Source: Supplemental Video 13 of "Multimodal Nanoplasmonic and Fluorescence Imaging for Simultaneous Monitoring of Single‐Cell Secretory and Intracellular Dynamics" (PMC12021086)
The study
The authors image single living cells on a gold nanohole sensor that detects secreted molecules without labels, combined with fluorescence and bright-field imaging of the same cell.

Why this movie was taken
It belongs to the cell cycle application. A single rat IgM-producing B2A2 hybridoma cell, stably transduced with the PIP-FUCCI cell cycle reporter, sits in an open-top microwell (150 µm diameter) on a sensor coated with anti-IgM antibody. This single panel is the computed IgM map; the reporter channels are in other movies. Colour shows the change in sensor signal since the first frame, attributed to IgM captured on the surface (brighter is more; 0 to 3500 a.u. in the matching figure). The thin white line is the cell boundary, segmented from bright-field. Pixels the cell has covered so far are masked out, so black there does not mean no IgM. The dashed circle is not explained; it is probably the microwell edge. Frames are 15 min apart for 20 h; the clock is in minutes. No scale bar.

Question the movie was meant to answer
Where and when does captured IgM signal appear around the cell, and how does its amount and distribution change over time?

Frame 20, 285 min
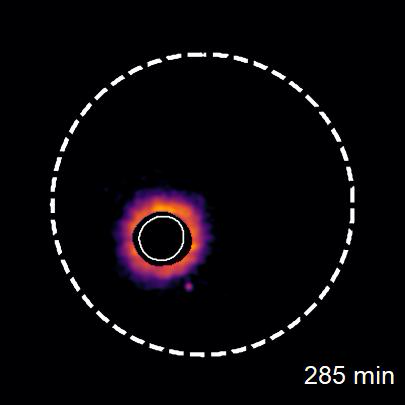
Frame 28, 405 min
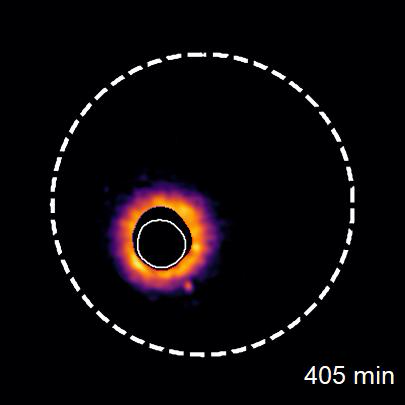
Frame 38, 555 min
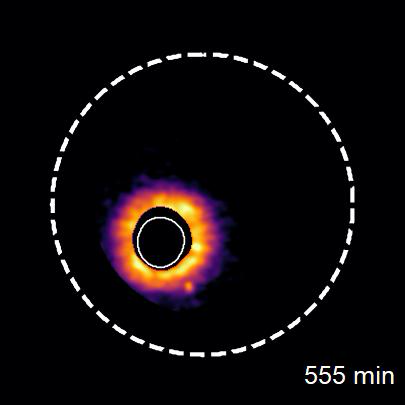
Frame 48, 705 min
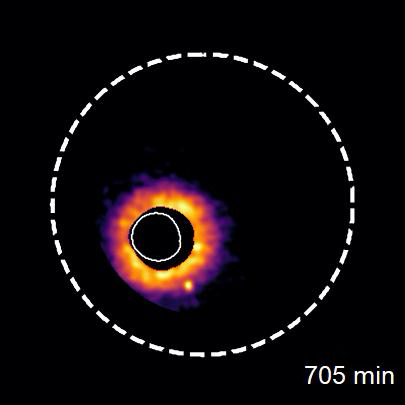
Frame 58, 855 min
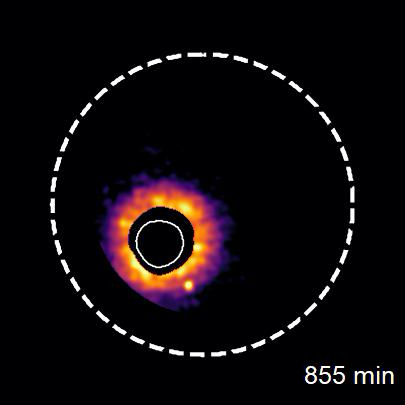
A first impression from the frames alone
IgM capture rises in S phase, stalls across S to G2, then resumes in the outer band in G2. Frames: the deposit strengthens most between 285 and 405 min, slows by 555 min, is almost flat from 705 to about 1005 min, then gains again by 1095-1155 min, mainly outside the inner rim. The earlier notes on this cell's companion reporter movies place these intervals in S, the S-to-G2 passage and G2. Inference: filled sites near the cell should not stop gain at emptier sites farther out, and the late outer gain argues against a dead surface. Secretion itself may therefore have paused and resumed, possibly with cell-cycle state. Baseline drift and binding balanced by release remain open, and this is one cell.

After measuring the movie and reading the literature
Antibody deposit rises, slows, then creeps up
Around one antibody-producing cell the captured antibody built up quickly, slowed sharply at every distance about 9.5 hours in (about two hours after the paper's start of G2), and crept up again late, but whether release itself fell and recovered cannot be settled from this movie, and the total curve is already plotted in the paper.

The tests that would decide this (this run's reference-well trace, raw profiles, a final check of free capture sites, many phase-aligned cells) cannot be run from rendered movies. What follows is one cell.

Its IgM deposit rises, flattens and rises again. Band slopes are 156-260 a.u./h at 6.5-9.5 h, break at 9-10 h in 7 of 7 bands, and turn up at 16-18 h. The slowdown and late upturn appear in 8 of 8 sectors. Two points of the first reading fail. On average the outer bands kept about a fifth to a quarter of their slope, although 2 of 8 sectors were flat. And the late gain is not mainly outer: the rim rises 56 a.u./h against 97 outside. The phase label is also off: G2/M starts near 7.3-7.5 h in the paper, and fast gain runs about two hours past it.

Did release fall? A break at all distances together favours it over rim filling. But every frame is corrected by the reference well's mean and three standard deviations, and shared additive jitter is visible in both PIP-FUCCI maps. If the rim is full and serves as baseline, the 6.5-8 um band has no lull and no restart (32, 74, 47, 35 a.u./h). With dissociation, release falls to about 40% and recovers; with a free offset, it halves and keeps falling. A synthetic pause was also fitted tolerably by constant release with a moving offset. A partial slowdown is my best reading at about even odds; recovery is not established and cause is untested.

Bright-field area, free of the reference correction, breaks at 10 and 17 h, close to the deposit's breaks. Against this, wall fringes change from about 10.5 h, and in the dividing cell area and IgM did not match.

Of two other IgM maps, one shows a lull: the dividing cell is flat in all bands at 5.5-7 h, then rises by a similar amount everywhere. The paper boxes that plateau as reduced secretion at division; its even rebound also fits a shared offset. Neither map covers a long G2, so repetition is untested.

Fig. 4e already plots this cell's rise, plateau and slow rise, and the group's 2023 paper names that shape type III in 16.6% of hybridoma cells. The population data show no S-to-G2/M fall (a check text). What is left is mostly a caution: one linear rate per phase merges fast, flat and slow stretches, site filling and baseline shifts.

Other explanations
1. Constant release, filling sites and a moving baseline (about 30%). For: each map frame is corrected by the reference well's mean and +-3 sigma in two channels, so changes there move the whole map (Methods); shared additive jitter is seen in 2 of 2 PIP-FUCCI IgM maps (gain 0.76-1.15; 0.75-1.20); the rim falls and rises with the rest; rms 30. Against: needs an offset rise of about 270 a.u. at 7-9.5 h then a fall of about 320; free-release fits are better. Limit: this fit also absorbed a synthetic true pause (rms 26), so it cannot decide.
2. Full pause then restart at the S-to-G2 passage, as first proposed (about 10%). Against: mean outer slope stays +34 to +43/h; outer minus rim is 74 and 47/h at 9.5-16.75 h versus about 0 in the synthetic pause; break is about 2 h after the phase boundary. For: 2 of 8 sectors flat; rim loss plus upward drift could hide a pause. Positive control: in the dividing cell's plateau outer minus rim is about 0 (12+-58), as a pause or a shared offset would give.
3. Focus, evaporation or medium change near 10 h (about 10%). For: wall fringes steady at 3-10 h then changing; debris blurs. Against: no return at the late upturn; IgM and area break slightly earlier; weak short-term correlations with focus proxies (0.2-0.34).
4. Surface exhausted everywhere: excluded, outer bands lie far below the rim and still gain.
5. Display saturation: not the cause, at most 8% of rim pixels at top colour.

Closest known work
PMC12021086 (source, opened): same cell and total curve (Fig. 4e). Left over: distance-resolved slopes, the break about 2 h after the phase boundary, the shared additive offset, and the matching area breaks.
PMC10365996 (opened, passages): nearest independent paper, same laboratory. Names type III hybridoma secretion, rise, plateau, further rise (16.6% of untreated cells), and reports a plateau before mitosis. Same curve shape; IgG rather than IgM and no phase reporter found in the passages read.
PMC9263219, PMC10941482 (not opened, abstracts): Golgi unlinking in G2 needed for mitosis; possible background only.

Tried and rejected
No repeated frames. First geometry fit replaced by a stricter one. Debris spot first mislocated, then found at (187,283) and excluded; it is present in bright-field from frame 1. Shared clock-time jitter with the dividing cell: r 0.12-0.16, no sign of a common run-wide disturbance. Fits in a check at Smax 3500 and 4500 with constant release were degenerate and are not used. Inner-subtracted slopes vary by sector. File named Video 18 shows no deposit; the IgM map is in the file named Video 17. My first draft said the dividing cell rises throughout with one dip; a check shows a 1.5 h plateau in all bands, now corrected.

